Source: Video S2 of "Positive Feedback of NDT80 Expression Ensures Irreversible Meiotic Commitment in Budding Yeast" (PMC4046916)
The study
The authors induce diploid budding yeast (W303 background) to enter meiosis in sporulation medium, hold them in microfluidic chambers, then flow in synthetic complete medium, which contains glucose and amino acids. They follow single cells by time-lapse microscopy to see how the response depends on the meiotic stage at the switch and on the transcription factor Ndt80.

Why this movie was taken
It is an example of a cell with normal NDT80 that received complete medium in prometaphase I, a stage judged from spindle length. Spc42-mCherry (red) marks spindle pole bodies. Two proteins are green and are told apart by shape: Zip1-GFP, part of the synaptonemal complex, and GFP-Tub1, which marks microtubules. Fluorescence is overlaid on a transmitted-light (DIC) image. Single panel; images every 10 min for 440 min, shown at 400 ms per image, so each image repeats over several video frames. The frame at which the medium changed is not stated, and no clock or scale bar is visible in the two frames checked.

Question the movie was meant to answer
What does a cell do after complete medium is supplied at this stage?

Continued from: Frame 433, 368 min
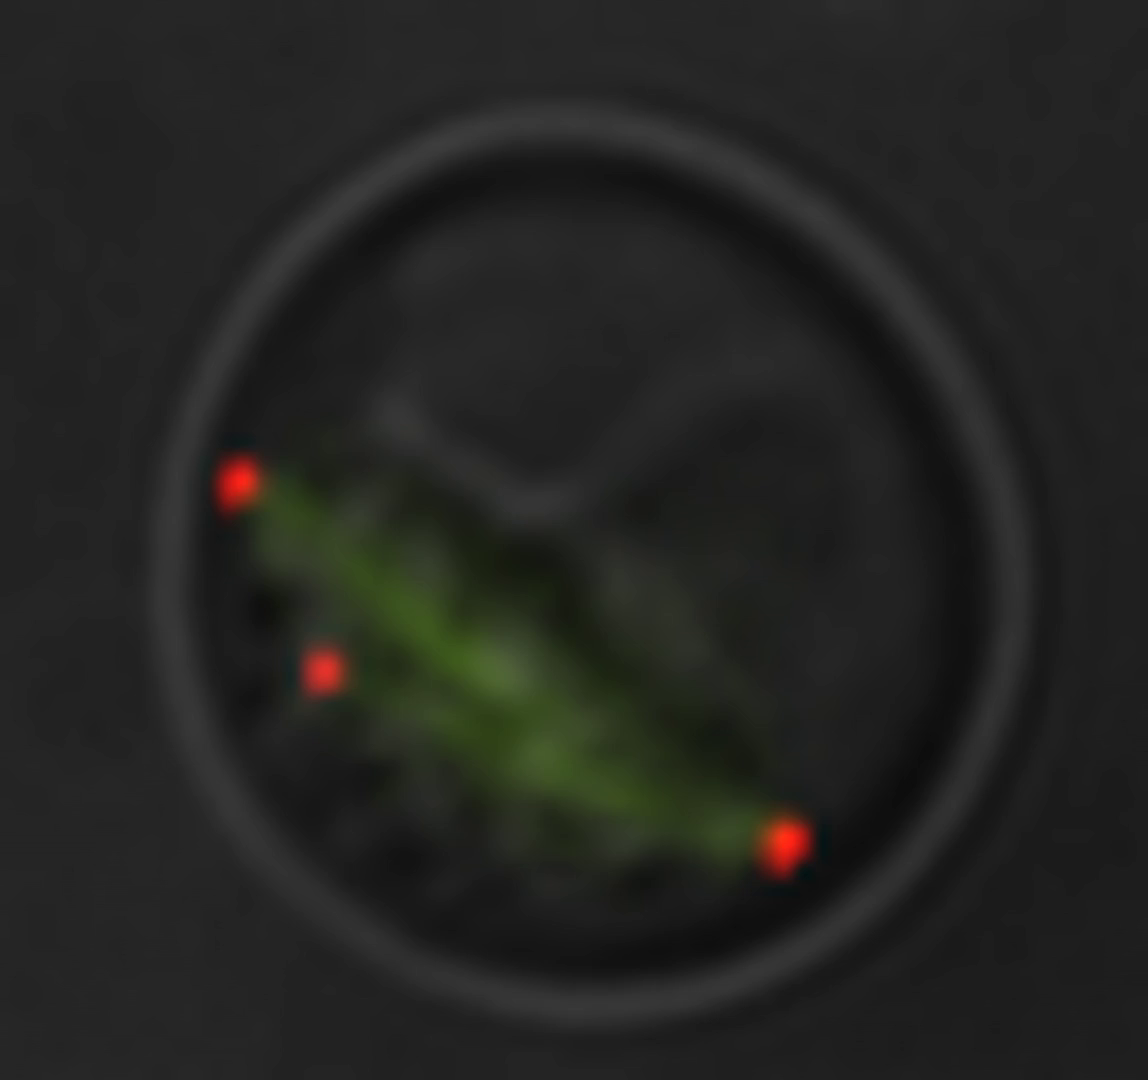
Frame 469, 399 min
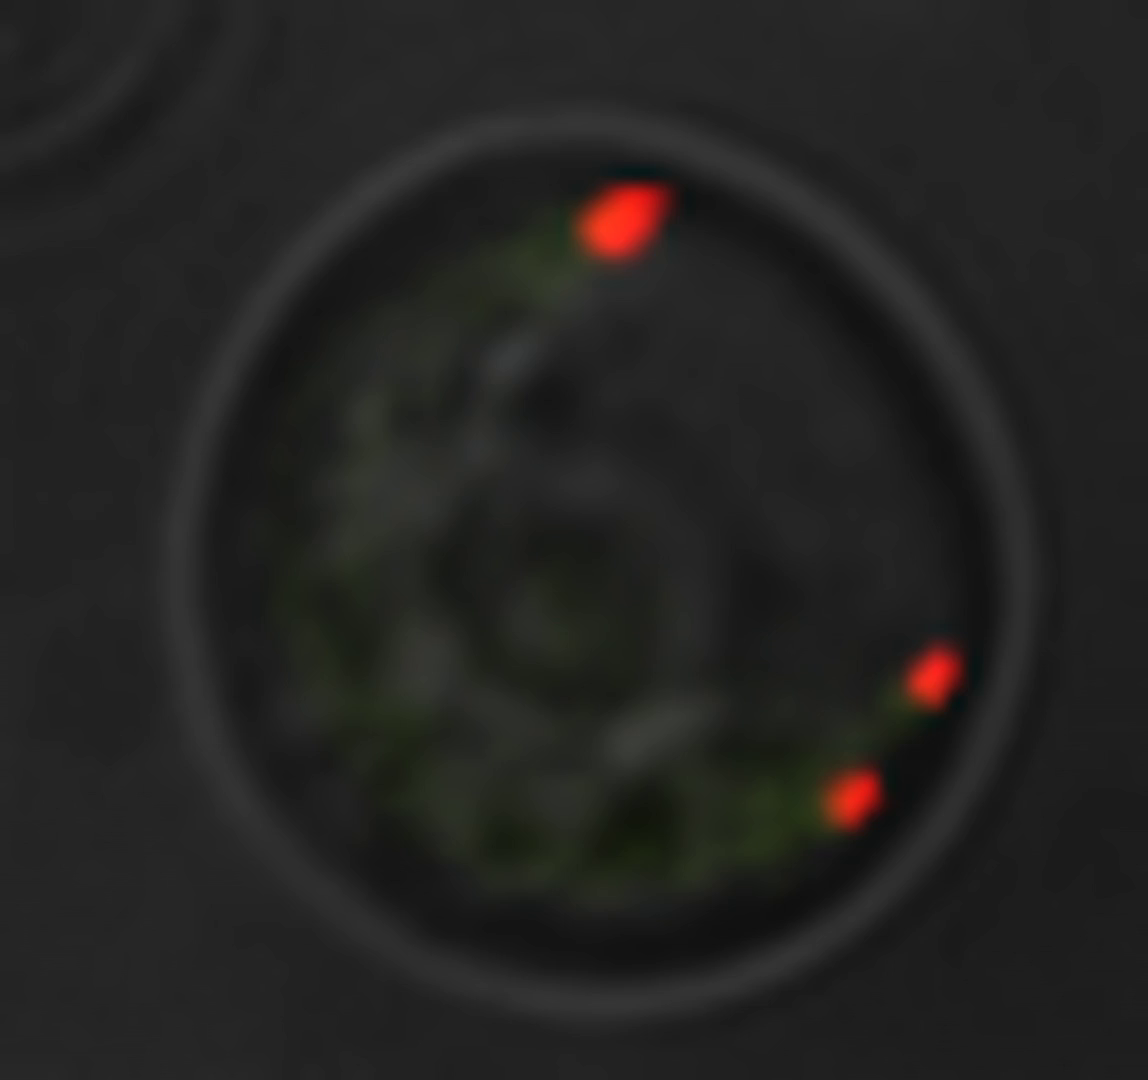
The cell has driven anaphase II to its full extent and is probably now dismantling both spindles as it leaves meiosis II. By 379 min four Spc42 foci were visible, two at each end of a pair of bowed GFP-Tub1 tracks, confirming the fourth pole suspected at 368 min. By 389 min the poles had travelled farther around the cortex. The spindles, more curved and dimmer, followed an arc longer than the cell's diameter, as expected if midzone sliding continues after the poles reach the cell's edge. They bend around a smooth region, probably a vacuole.

By 399 min the tracks have broken into weak patches with short stubs at the poles, so microtubules are probably depolymerizing, although spreading and bleaching could also dim them. Two poles now overlap as one large focus.

In other work, meiosis II pole bodies seed the membranes that enclose spores; none is visible here. The cell has completed its second chromosome segregation without budding, strongly supporting commitment.

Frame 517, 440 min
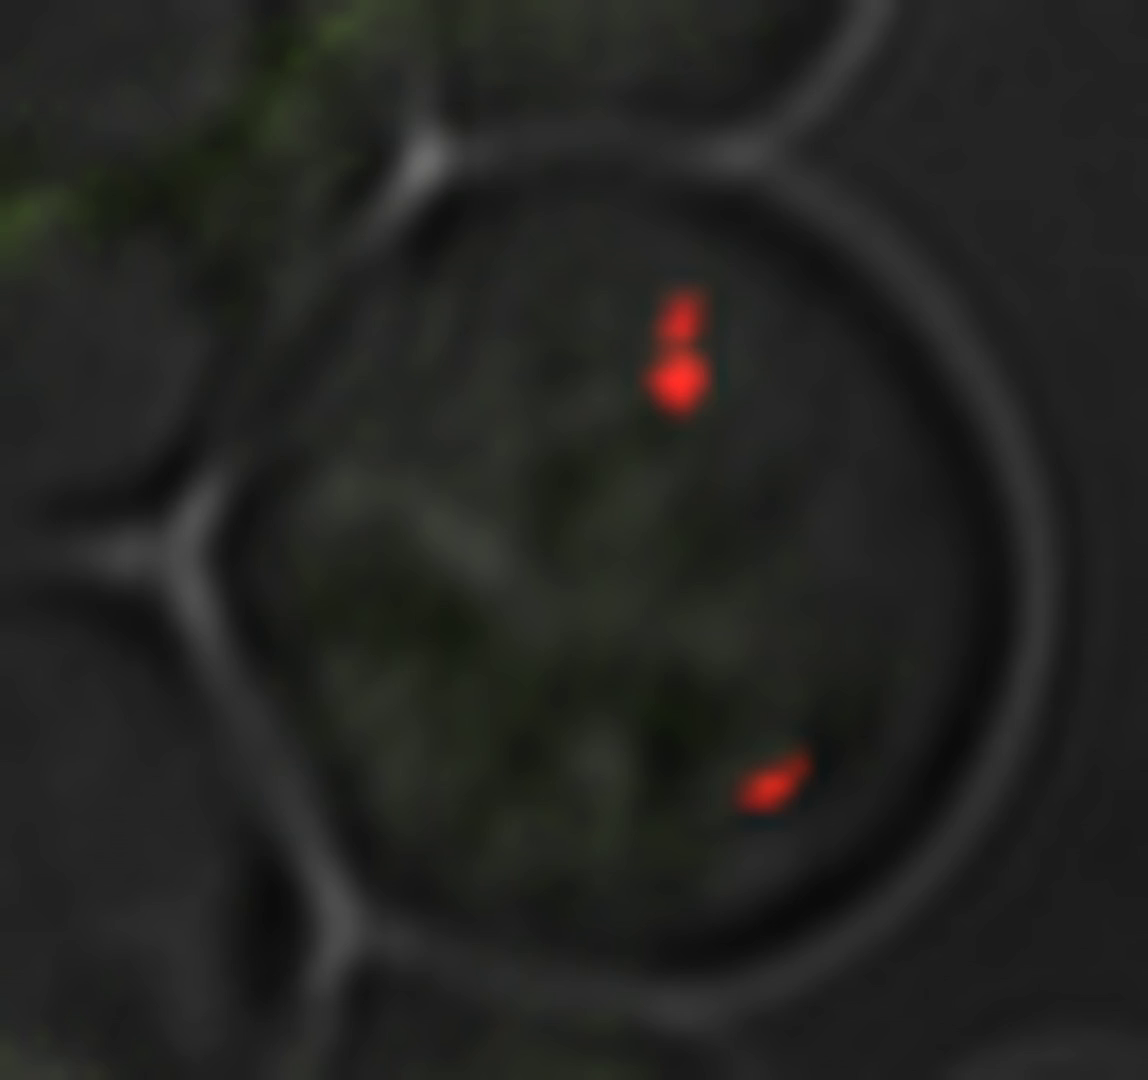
The cell has completed its exit from meiosis II and ends the movie without budding. At 413 min four separate Spc42 foci confirm that the large focus at 399 min was two overlapping poles. The last GFP-Tub1 stubs at the poles then fade to a diffuse background, so spindle disassembly looks complete.

Freed from their spindles, the poles drift. The pole groups come within about a fifth of a cell diameter of each other by 420 min, then lie half a diameter apart at 440 min, with one pair well away from the cortex. Each pole is probably carried by a haploid nucleus or nuclear lobe moving through the cytoplasm. Only three foci are now clear; the fourth probably overlaps another or is out of focus.

Neighbours crowd in after 413 min and flatten this cell's wall; one carries a long GFP-Tub1 spindle, perhaps mitotic. No spores are distinguishable, so sporulation is not shown. The cell has now spent about 260 min in what is probably complete medium without budding or growing appreciably, whereas two other cells in this study swelled and budded within about 160–180 min of their own shrinkage. If the medium did arrive at the prometaphase I shrinkage, the cell was committed to both divisions.

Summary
Under starvation, yeast meiosis follows one DNA replication with two divisions. Ndt80 drives pachytene exit, allowing Zip1 release and spindle assembly inside an intact nucleus. APC/C-triggered separase then frees homologs and later sister chromatids.

From 0 to about 123 min this cell was probably in late prophase I, with persistent, presumably nuclear Zip1-GFP and a microtubule array that repeatedly reoriented, usually with one visible Spc42 focus. That signal thinned at 133–143 min, suggesting Zip1 release, and a rod-like meiosis I spindle was evident by 153 min. Some earlier bars could have been short spindles. Between 164 and 174 min the cell abruptly shrank by about 5%, probably because complete medium arrived. The spindle stayed short, with fluctuating apparent length, until anaphase I at about 256–276 min. By 287 min it had disassembled, leaving tubulin beside two separated poles. Two meiosis II spindles formed by 297–307 min and elongated almost together by 368 min. Four poles were visible at 379 min, and spindle microtubules were lost from about 399 min. At 440 min only Spc42 foci remained; no bud or spores were visible. Counted at one image per 10 min, the earliest events fall up to 10 min later than the times given here.

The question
This cell completed both meiotic divisions without budding. The movie answers the question largely: the cell's behaviour is clear, and the sudden shrinkage at 164–174 min, when the spindle was a short rod, probably marks the switch in prometaphase I. Two other cells in the study show a similar 3–4% step at about their stated stage of medium addition. The strongest evidence is the meiosis I spindle at 153–256 min, its elongation at 266–276 min, separated poles at 287 min, paired meiosis II spindles at 307–348 min, anaphase II at 368–389 min, and four poles at 379 and 413 min. The cell was therefore probably committed to both divisions when the medium changed. Its unbudded state about 260 min after the switch is informative, because the two comparison cells budded about 160–180 min after theirs. The second division matters too, since another cell in the study divided once and then budded. Prometaphase I alone does not fix the outcome: one comparison cell, described as switched at that stage, returned to growth. One cell cannot show how often commitment happens or that Ndt80 is required, and spore formation remains unseen.

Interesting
1. The prophase array repeatedly swung and travelled, then shifted less after about 130 min as Zip1 thinned. Telomere-led motion may end near pachytene exit, but whole-nucleus motion need not be telomere-led (PMC8656277). Confidence is moderate for the movement and low for its cause, since 10-min sampling misses fast motion. Second-scale 3D imaging of Zip1, telomeres and pole bodies, with actin or microtubules disrupted, would test it.

2. The two pole regions drew together between 287 and 307 min while meiosis II spindles formed. A continuous nucleus may recoil once the anaphase I spindle is lost. Confidence is high for the approach in projection and low for recoil. A nuclear-envelope marker and 3D imaging would test this.

3. After the shrinkage this cell regained only 1–2% of its diameter and then stayed level, while the two comparison cells that returned to growth enlarged by about 7–9%. A committed cell may shut off growth as well as budding despite nutrients. Confidence is moderate for the difference and low for its cause, with one committed cell. Volume tracking of many cells, with a growth reporter and an inert dye marking the switch, would test it.

